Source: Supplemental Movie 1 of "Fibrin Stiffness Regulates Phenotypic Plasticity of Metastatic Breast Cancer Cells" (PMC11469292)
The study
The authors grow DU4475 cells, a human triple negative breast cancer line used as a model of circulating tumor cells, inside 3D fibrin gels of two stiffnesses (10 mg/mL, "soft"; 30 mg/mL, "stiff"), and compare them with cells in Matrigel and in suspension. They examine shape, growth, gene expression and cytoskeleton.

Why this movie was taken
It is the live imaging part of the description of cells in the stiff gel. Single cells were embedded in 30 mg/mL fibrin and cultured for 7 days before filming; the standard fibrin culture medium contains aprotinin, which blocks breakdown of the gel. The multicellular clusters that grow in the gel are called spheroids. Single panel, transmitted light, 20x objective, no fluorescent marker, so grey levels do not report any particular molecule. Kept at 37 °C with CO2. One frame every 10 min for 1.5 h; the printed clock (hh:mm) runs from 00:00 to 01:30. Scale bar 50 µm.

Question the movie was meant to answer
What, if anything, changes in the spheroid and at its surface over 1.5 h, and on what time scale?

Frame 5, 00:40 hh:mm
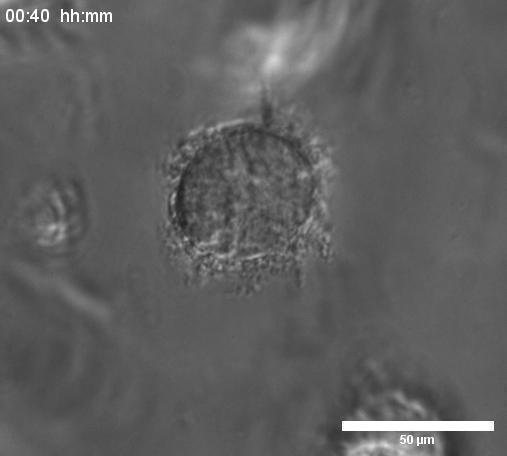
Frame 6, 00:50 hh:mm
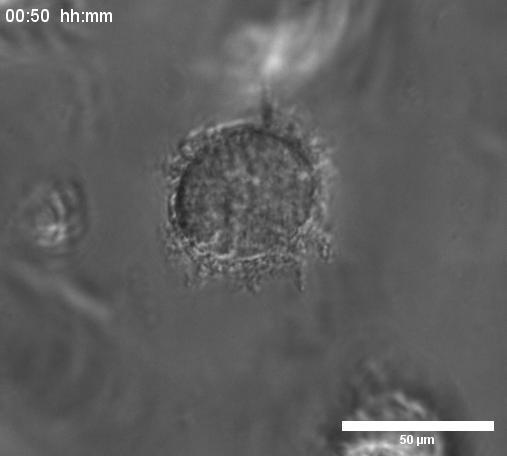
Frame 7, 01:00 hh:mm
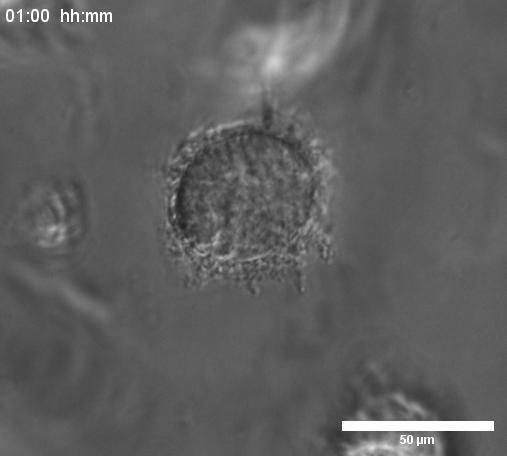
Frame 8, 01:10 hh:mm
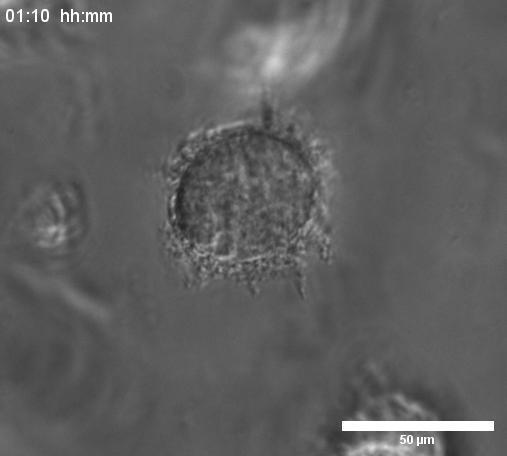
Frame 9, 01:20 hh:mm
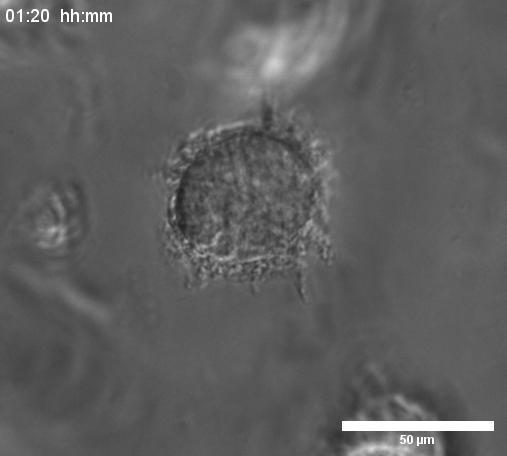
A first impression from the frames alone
A slender projection regrows along its old line and passes its starting reach in dense fibrin. Seen: the projection shortens slightly up to 00:20, holds until 00:40, then becomes longer, straighter and sharper by 01:10-01:30. The notes put the gain at about 4 µm by 01:20. Known: pores in dense fibrin are much smaller than a cell, and aprotinin, if present, restrains plasmin-driven digestion. Inference: an outer cell may keep a base and reuse a channel left by an earlier protrusion, so that regrowth needs little new digestion. Slow growth over tens of minutes does not look like a single bleb cycle. A thin process tilting into the focal plane could add apparent length, although the gain builds over several frames.

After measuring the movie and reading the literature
A cell protrusion shrinks, then regrows past itself
On one breast cancer cell cluster in a dense fibrin gel, one thin protrusion appeared to pull back by about 2 µm, pause for about 20 minutes, then grow out again along nearly the same line to about 2 µm beyond its first reach, while a neighbouring tuft withdrew.

This rests on one projection, on one spheroid, in the only movie. A scan of the whole rim found no second convincing case of retraction, pause and regrowth. The tests that would settle the cause, labelled fibrin and a z-stack, cannot be run here.

The observation itself holds. The field drifts about 2.5 µm down the frame, along the projection, so uncorrected tips exaggerate growth. With the spheroid held still and the nearby rim steady to 0.2 px, the visible tip withdraws 2.1 µm by 00:20, stays until 00:40, is near its first reach at 00:50-01:00, is clearly past it at 01:10, and ends 2.0 µm beyond. The first reader's 4 µm is the gain from the shortest state. An edge filter along the late path, checked against off-path background, sees the distal part vanish and return, and sees nothing beyond the old reach until 01:10.

The regrown part lies within 0.3 µm of the vacated line. This is weaker than it sounds: only about 2 µm was vacated, and the shaft below never left, so regrowth from it would follow that line anyway. Reuse of a channel in the fibrin is untested, and the last advance lies beyond the earlier visible reach.

Some measurements go against a simple change of length. The distal part was fainter at the start than at the end, the base lost a little contrast, and the mid-shaft widened from 1.3 to nearly 2 µm. That would fit tilt into focus, or a second process joining; an oblique limb does appear there late. Out-of-focus objects also show slow creep in depth. Against a global focus change, the creep is one-way whereas the tip goes back, waits and advances, and a tuft about 17 µm away shortens by 4-6 µm meanwhile. More of the rim lost than gained reach over the movie.

The source paper uses this movie to say that protrusions extend and retract at their tips, with net growth during culture, over minutes to hours. It tracks none and does not mention regrowth on the same line; its figures and supplement are stills. The nearest other work shows breast cancer cells in plastic nanoporous gels making extension and retraction cycles, with densified matrix left behind and lasting channels, without proteases. There the matrix was imaged, so it is the better test.

Verdict: a measured single example of a behaviour already reported for this movie. What remains new is a small detail, same-line regrowth past the first reach, with tilt not excluded and mechanism unknown.

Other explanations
(1) Tilt or focus change of this process (about 20%). For: the distal part gains contrast while the base loses a little and the mid-shaft band widens; out-of-focus objects show slow one-way change (top contrast +10%, left cell scale -1.4%, spheroid contrast +18%), so creep in z is likely. Against: that creep is one-way while the tip retracts, holds, then advances; the base stays visible and sharp; the tuft fades as the shaft grows. A global focus change is unlikely; local tilt is not excluded.
(2) A second process joining the first (about 10%). For: an oblique dark limb meets the shaft from the left near (294,275) at 01:10-01:20 (a check pictures), and the band widens there from 00:50. Against: the right-hand edge is continuous with the old shaft.
(3) Field drift alone: rejected; the registered gain from the minimum is 12.4 px and the course is not monotonic.
(4) Bleb cycles at the tip: 10-min sampling cannot see them; slender shape and an advance kept for 20-30 min argue against a single bleb (under 5%, inference).
(5) Fibre or crack in the gel: under 5%; nearby gel features move 0.7 px or less, but no label rules it out.

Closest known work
PMC11469292 (source, opened): same movie; tip extension, retraction and net growth stated. Left over: one measured example that regrows on nearly the same line past its first reach.
PMC6175826 (nearest other, opened): MDA-MB-231 cells in plastic nanoporous alginate-Matrigel networks; invadopodia-like protrusions cycle through extension and retraction over hours (length traces), independent of RhoA; densified matrix persists where protrusions retracted; lasting channels without proteases. Same kind of behaviour and the precedent for the channel idea. Differs: single cells, not fibrin, matrix imaged.
PMC9523704 (opened): protrusions extend in force steps in Matrigel; passages read show no retrace.
PMC8786978 (opened): model and collagen imaging; cites repeated elongation-retraction cycles as needed for 3D invasion.
Searches on track reuse in fibrin and on DU4475 gave nothing closer (titles and openings only).

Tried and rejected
Raw tip positions: contaminated by 2.5 µm drift. Threshold 6: inside background. Sharpness in static areas is nearly constant but too weak to exclude z creep; fits of scale and contrast do show creep. Base-versus-tip contrast and band width as a tilt test: came out partly against a pure length change and are reported. Whole-rim search for further retract-hold-regrow events: none convincing besides this one; the polar map jumps in some sectors on background texture. A stall at the old end (00:50-01:00) as a sign of a channel end: two frames and threshold-dependent, dropped. My first draft said the line matched within half a pixel; row by row it is within 0.9 px.

